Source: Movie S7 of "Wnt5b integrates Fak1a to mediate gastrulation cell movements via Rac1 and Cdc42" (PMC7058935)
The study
The authors use antisense morpholinos, mRNA injection, cell transplantation and mutants to ask what focal adhesion kinase Fak1a does in cell movements of the early zebrafish embryo, and how it relates to Wnt5b.

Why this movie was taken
Identity is uncertain. The text cites Movie S7 as rhodamine-dextran-labelled cells from a fak1a morphant placed in an untreated host (epifluorescence, 30 min). The frames instead show one grey transmitted-light panel with no visible fluorescence, resembling the paper's DIC recordings of prechordal plate or lateral cells at 75-90% epiboly (63x water objective, every 10 s for 10 min; control morpholino N-25 or 5 ng fak1a morpholino). Which cell group and treatment is shown is not known. There are 61 frames; no clock or scale bar is visible. The white arrow at top right is not explained; it may mark the anterior or animal pole direction.

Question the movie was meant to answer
How do individual cells move and form protrusions during gastrulation, in what direction and how persistently?

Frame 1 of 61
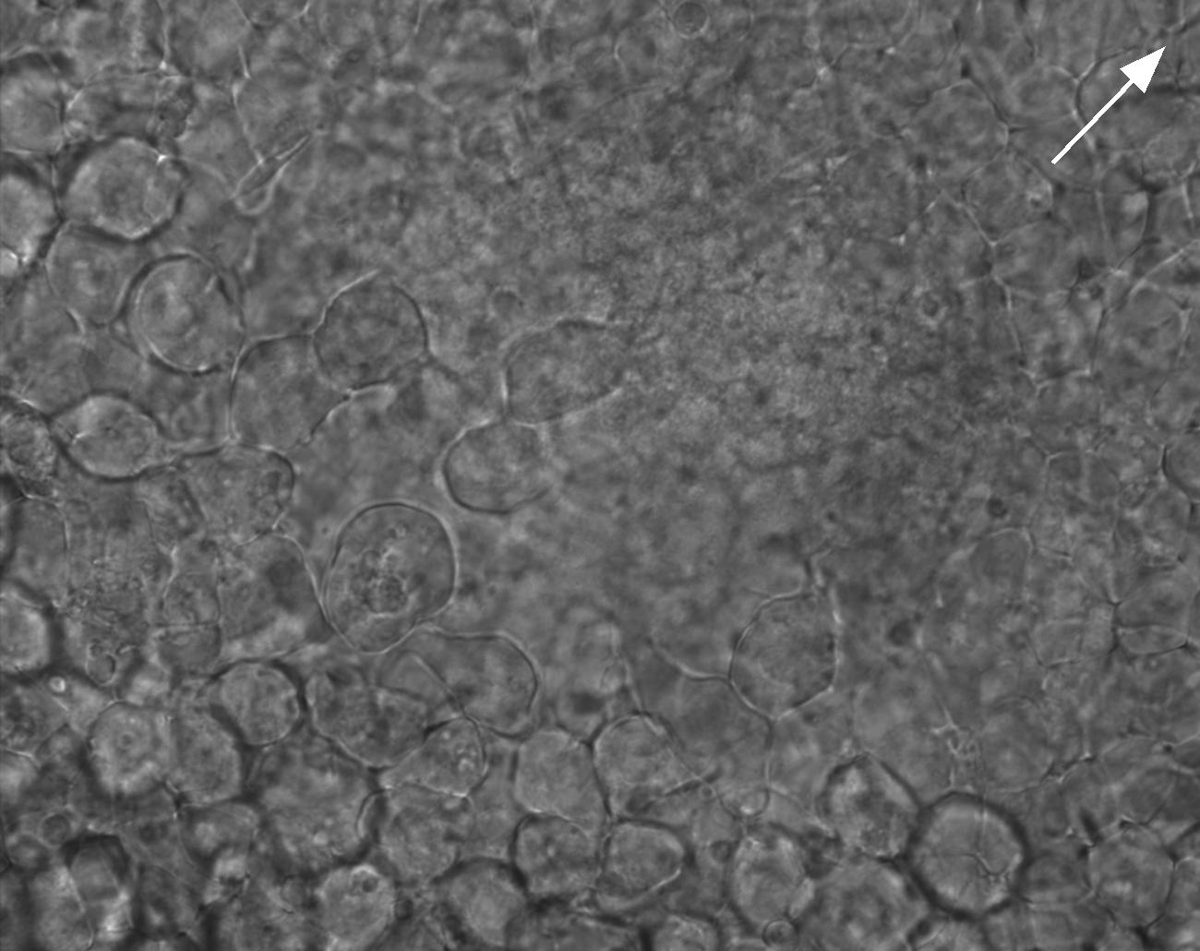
This is a gastrulating zebrafish embryo, in which internalised mesendodermal cells crawl between the yolk cell and the overlying ectoderm. In wild-type embryos, prechordal plate cells migrate toward the animal pole as a cohesive group, while lateral cells converge dorsally. Both use actin-driven lamellipodia and filopodia, along with pressure-driven blebs, and must balance grip on fibronectin-rich matrix and neighbours against release. Fak1a, a kinase at integrin adhesions, could tune that balance, and Wnt5b is a non-canonical Wnt that influences cell polarity and movement. The movie should show whether protrusions are aimed and whether bodies follow them persistently; which cell group and treatment we are watching is unknown.

At the start, rounded cells crowd the rear, taking the arrow as the probable direction of travel, and loosen into scattered cells at the margin of a granular zone with few sharp cell outlines, probably yolk surface or tissue out of focus. Some margin cells touch in pairs or short chains, so they keep contacts despite the gaps. One cell near the rear margin bears thin processes, and a narrow spike among the loose cells points roughly along the arrow. Beyond the zone, cells fit together as polygons, suggesting a more cohesive sheet, perhaps ectoderm. A single frame cannot show whether any protrusion is extending or retracting.

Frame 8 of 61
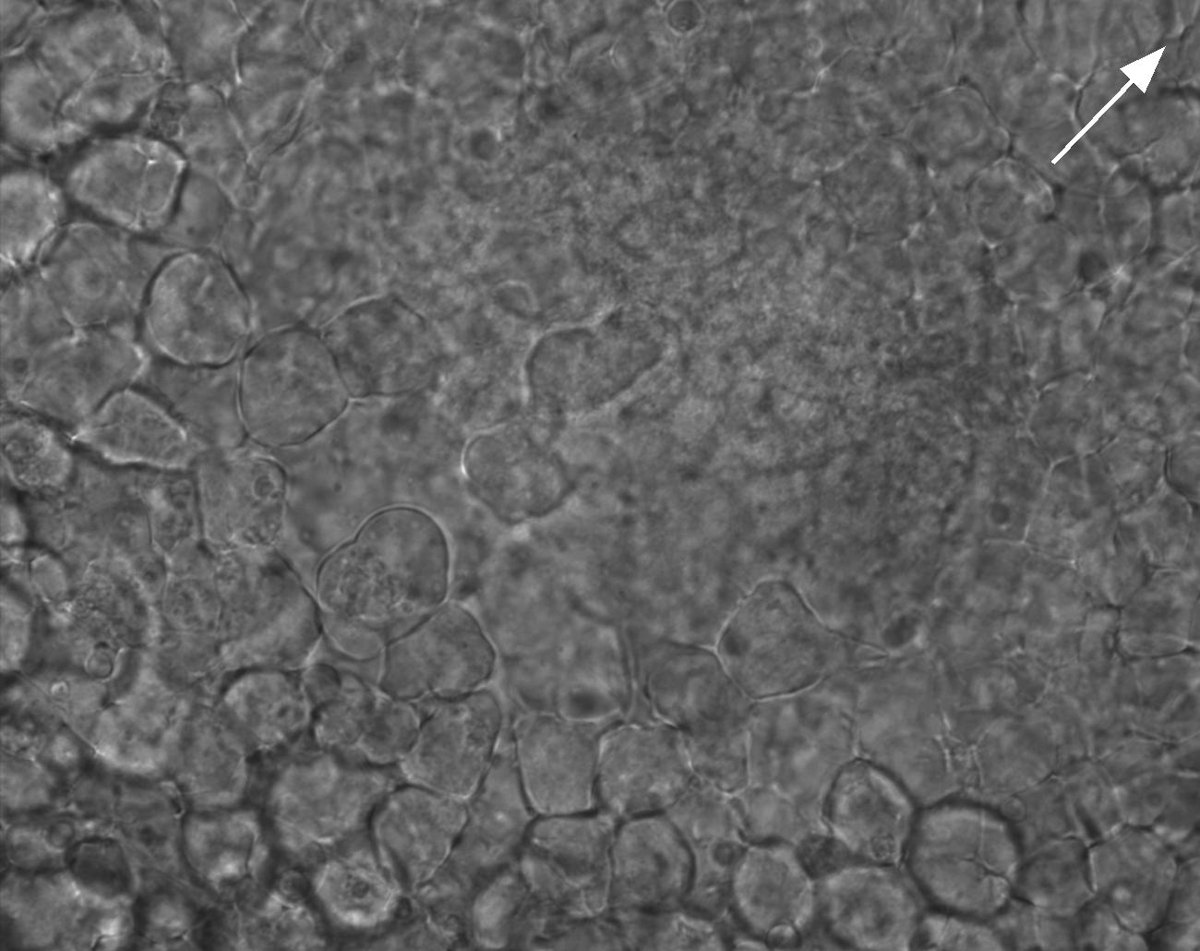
The loose cells keep remodelling their surfaces, but little of that activity becomes travel yet. The large granular cell makes the clearest protrusions: a smooth, clear bulge swells from its rear side, then a broad clear dome appears on the side facing the arrow, with the granules left behind a notch. This looks like blebbing, in which cortical contraction drives cytoplasm out where the membrane detaches from actin, because granules are excluded and the outline is smooth. The cell body barely shifts, so these blebs are not clearly propelling it.

The isolated cell near the rear margin swaps its thin upper process for a taper with a fine forked tip, pointing obliquely to the arrow and ending beside a small dark round body, again with almost no net movement. By contrast, the leading pair creeps forward by about a fifth of a cell width, and its front member lengthens along the arrow while the two stay close together. That is probably traction-based crawling, though matrix adhesions cannot be seen here. The polygonal sheet hardly changes.

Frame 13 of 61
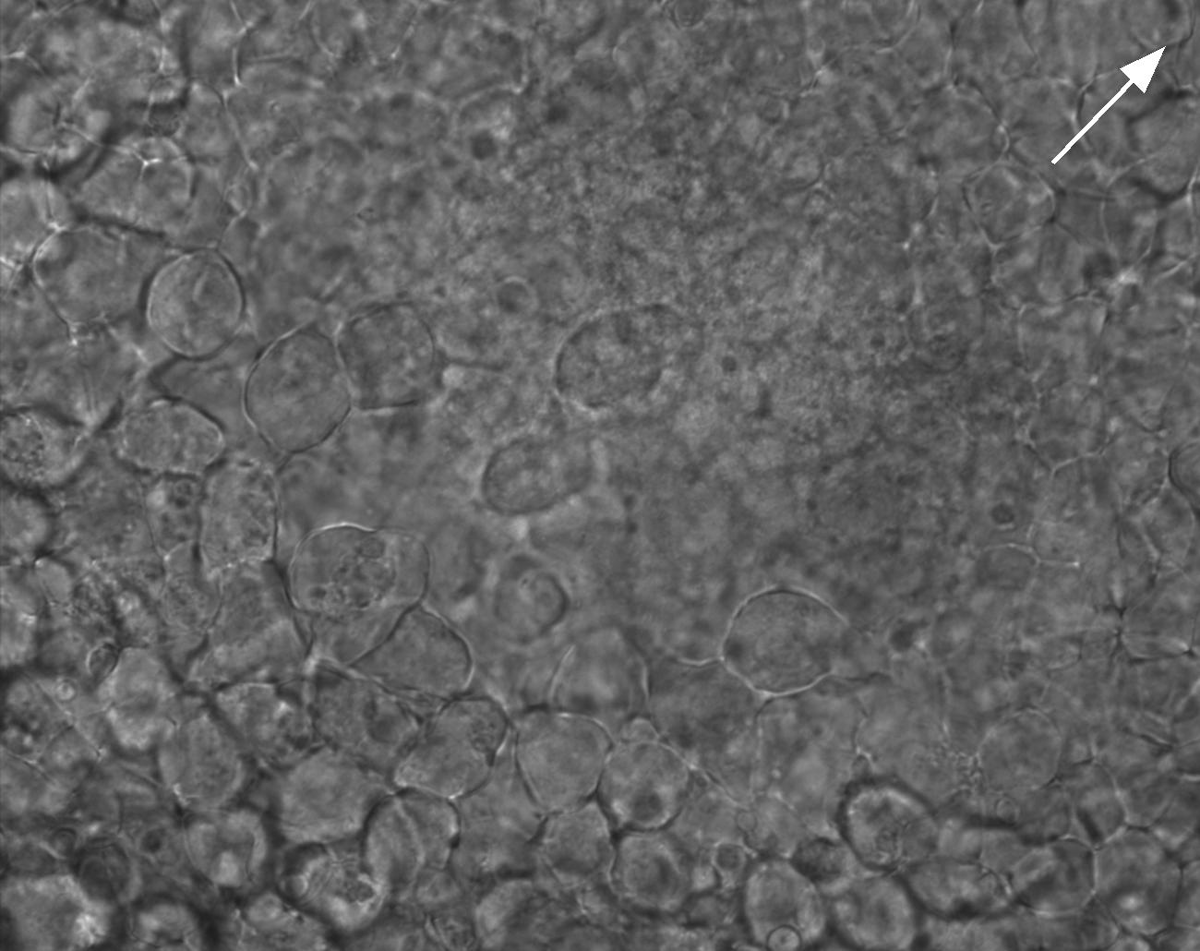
The loose cells split further into two behaviours: blebbing without travel, and slow advance of a pair. In the granular cell, the clear bulge does not stay on the side facing the arrow. It broadens, shifts sideways, and gives way to a clear pocket toward the rear, while the granular core stays nearly in place or slips slightly back. Cortical detachment and repair are probably recurring around the cell surface, so pressure is released in changing directions and gives no persistent push; weak anchorage could contribute.

The leading pair moves on by about a sixth of a cell width. The front member's rear edge draws in and its long shape becomes a compact oval, while its follower elongates and keeps up, consistent with extension followed by rear retraction. The isolated cell rounds up as its broad tapered side retracts, leaving thin processes on opposite flanks, so its protrusions are not yet steering it. A small round cell appears behind the pair, probably by coming into focus. At the rear margin, a cell that had stayed large and round loses that shape, becoming elongated and indented, perhaps the start of a division.

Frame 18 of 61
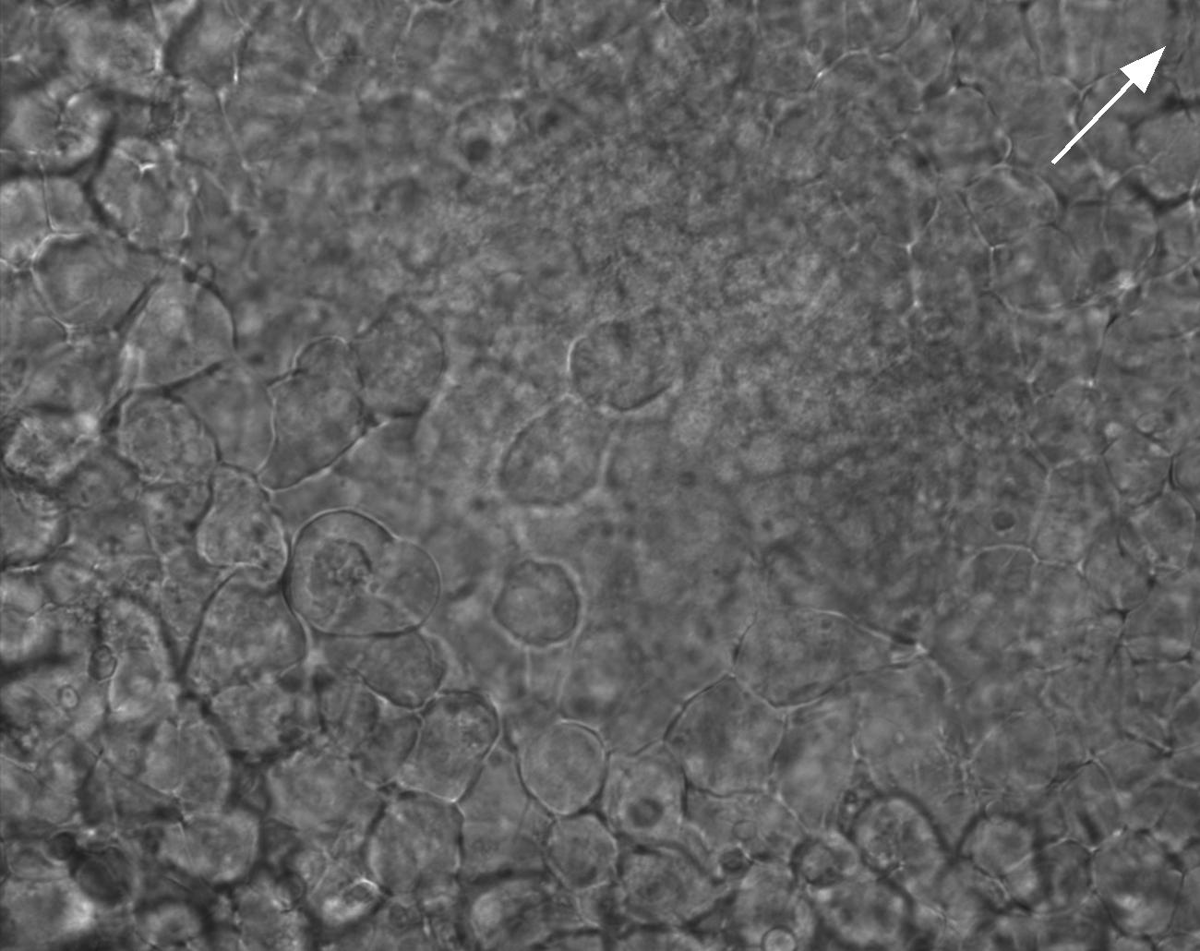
The isolated cell near the rear margin now polarises, the clearest change in this interval. It loses its round outline, flattens and draws out into a long taper ending in a fine tip, while its body shifts only modestly that way. This probably reflects actin-driven extension with the tip gripping matrix or a neighbour. The taper points obliquely to the arrow, so polarity need not match the presumed travel direction. An angular cell, only faintly outlined beneath it before, now shows sharply against its rear.

The granular cell keeps blebbing: a large clear dome forms on its forward side, spreads as the outline rounds, and is followed by a new notched bulge on another flank. Its core makes no lasting advance, supporting unstable pressure release rather than propulsion.

In the leading pair, the front cell nearly pauses and rounds while its follower moves up and closes the gap, so their progress is stepwise. Behind them, two other neighbours stay joined as the rear one stretches and becomes angular, suggesting that the contact bears tension. At the rear margin, the elongated cell indents from opposite sides and smaller outlines take its place. This is probably cytokinesis, though a focus shift may exaggerate it.

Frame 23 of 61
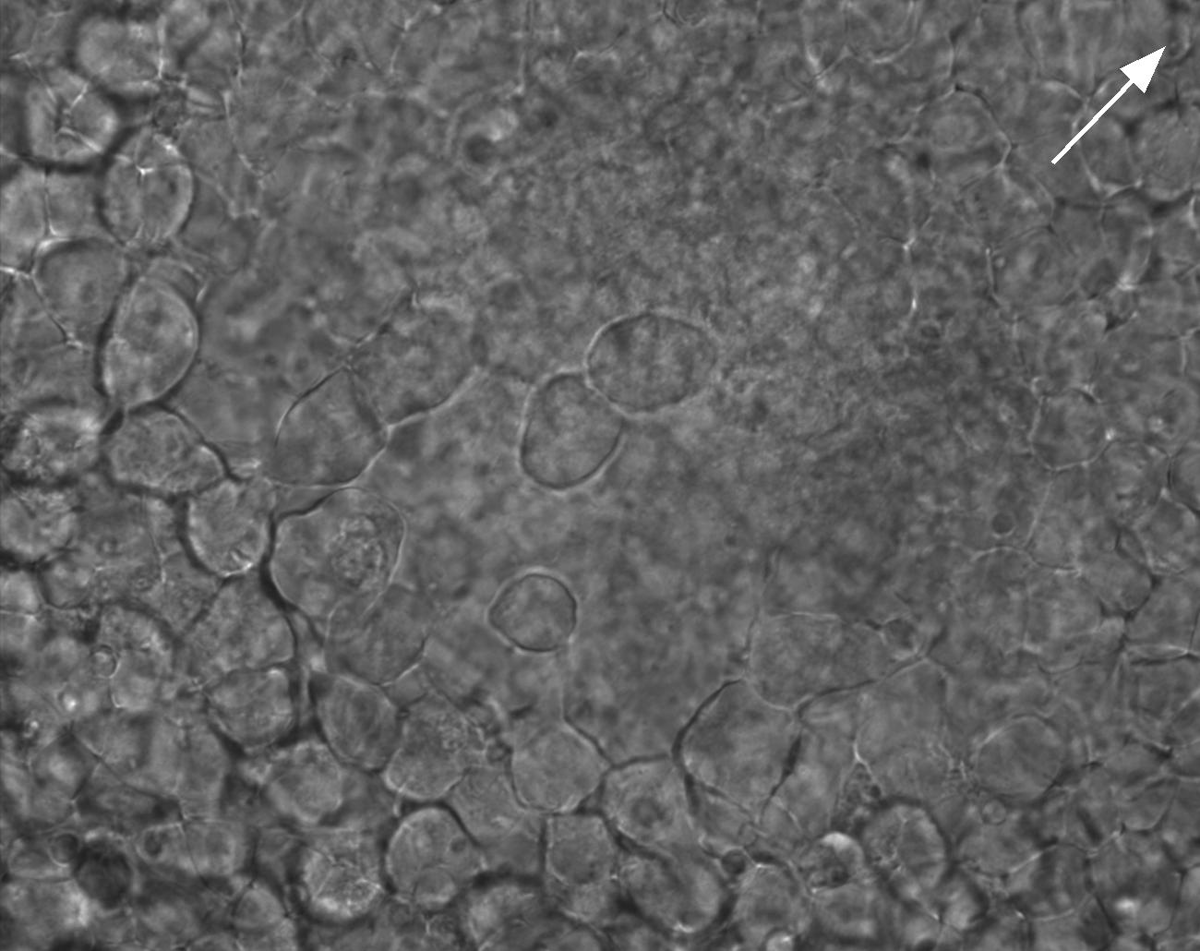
The leading pair resumes its advance, supporting stepwise crawling. The front cell moves about a third of a cell width and broadens into an oval, angled to the arrow rather than along it. The follower moves up by a similar amount and flattens against its rear, so their contact looks wider. That probably reflects cadherin-based adhesion keeping the two together while each grips and releases its substrate. The small single cell nearby hardly travels; it forms short blunt points and a brief clear crescent at its edge, probably a small bleb, so blebbing is not limited to the granular cell.

The granular cell's forward dome is absorbed as its outline rounds. Its granular core then slides to the forward flank, leaving clear cytoplasm at the rear, yet the cell outline ends slightly back. Its contents are being redistributed by shifting pressure, without net travel.

The tapered cell keeps its tip near the same place and its body gains little ground, so polarity has not become sustained migration. The small dark round body beside its tip was already there before the taper reached it, so it is more likely debris or a neighbouring structure than a bleb of this cell.

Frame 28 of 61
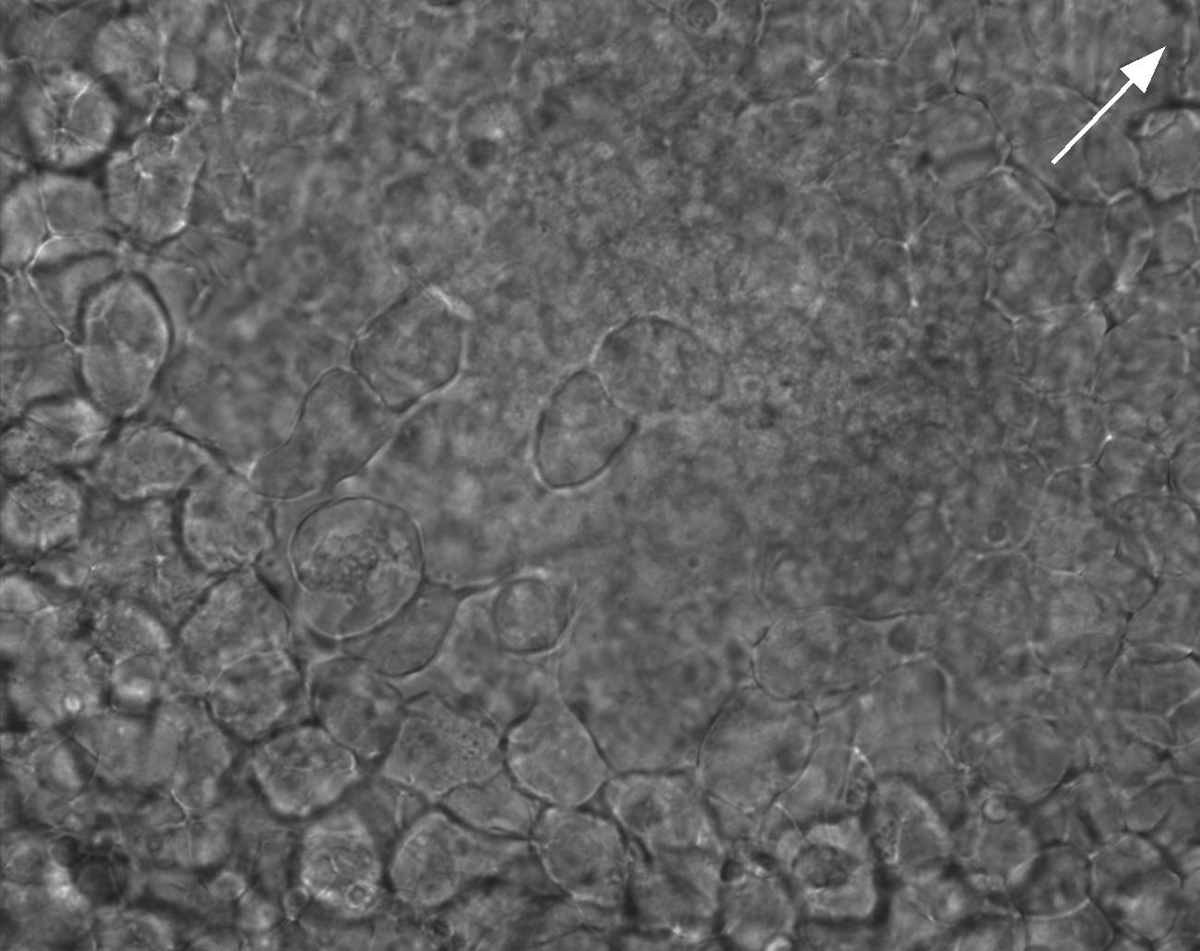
The loose cells now invest more in contacts than in travel. The neighbour beside the granular cell sharpens into a taper and sends a thin process to the small single cell, reaching along its edge. A cell at the rear margin also points a narrow, peaked extension toward it. These are probably actin-based protrusions probing or gripping a neighbour, but the small cell is not visibly pulled toward either.

In the second joined pair, the rear cell draws out into a waisted shape, its narrow tail still reaching the marginal cells, while the front cell shows a bright crest facing the arrow, possibly a ruffle. This strengthens the case that their contacts bear tension, although the front cell has also come into sharper focus.

The granular cell goes through another bleb cycle: a forward bulge spreads into a wide dome, then the outline rounds up. It ends displaced mostly sideways to the arrow. The leading pair nearly stalls as its follower narrows. The tapered cell opens its narrow tip into a broader front that spreads past the small dark body on the side facing the arrow, with the angular cell still against its rear. Its rear edge hardly moves yet, so this is a change of front rather than travel.

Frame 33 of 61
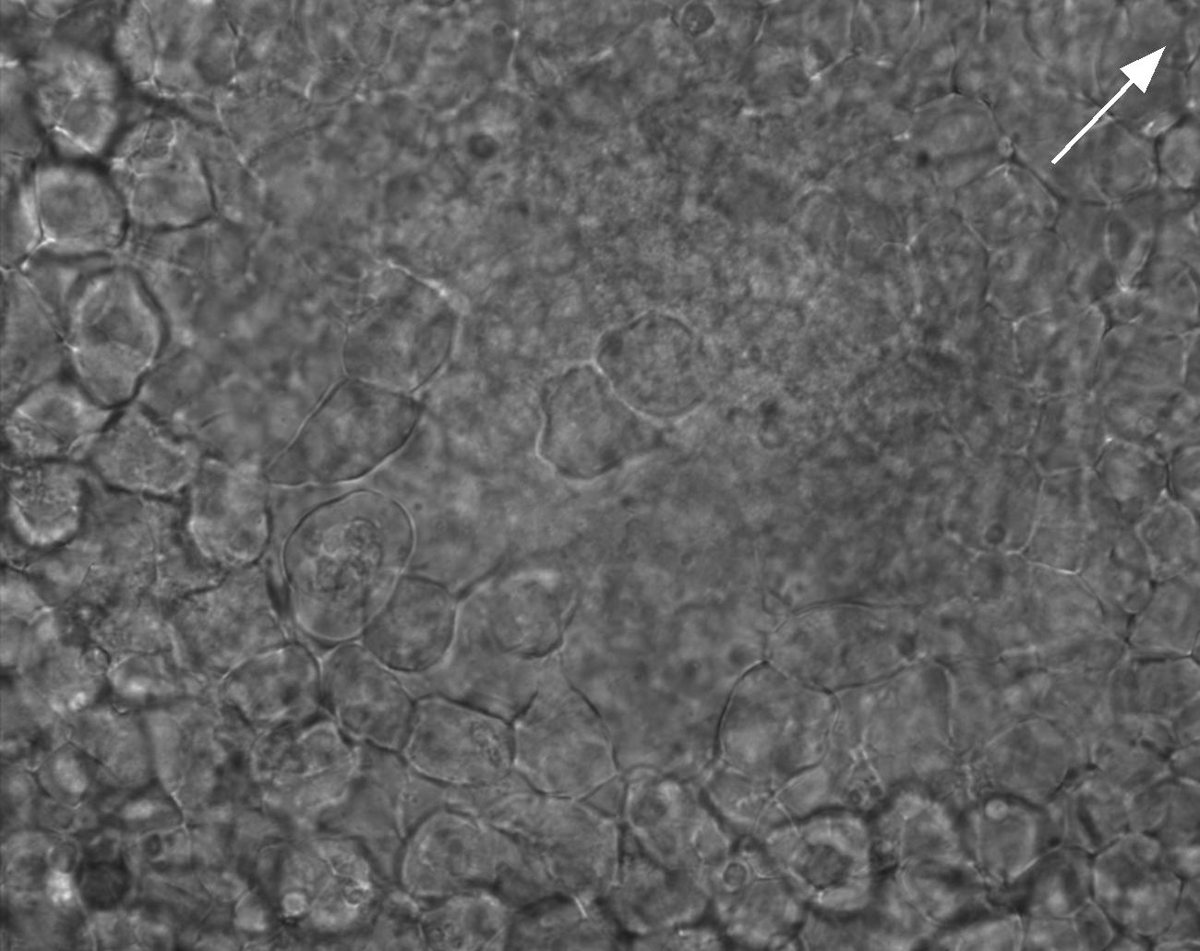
The loose cells now shorten behind their contacts, closing gaps more than they travel. In the second joined pair, the rear cell loses its waist and becomes a broad spindle as its bulk shifts toward the front cell, while its tail still reaches the margin. That fits cortical contraction drawing the body up behind a held contact. The front cell's crest lengthens along its forward edge, making a ruffle more likely, yet its body hardly advances.

The granular cell's tapered neighbour also rounds up, keeping its thin process to the small single cell, which becomes wider and more angular, as if the link now bears some load. The margin cell with the peaked extension broadens and edges forward, so here body follows protrusion a little.

The leading pair stays stalled: its follower turns angular and spreads sideways to the arrow, perhaps re-gripping. The granular cell throws out another dome toward the arrow, then reverts to an oval with no gain. The cell near the rear margin that had drawn out a taper keeps its broad front, and its rear edge now moves up by about a tenth of a cell width. The angular cell behind it stays in contact and follows, so this pair has begun to crawl together.

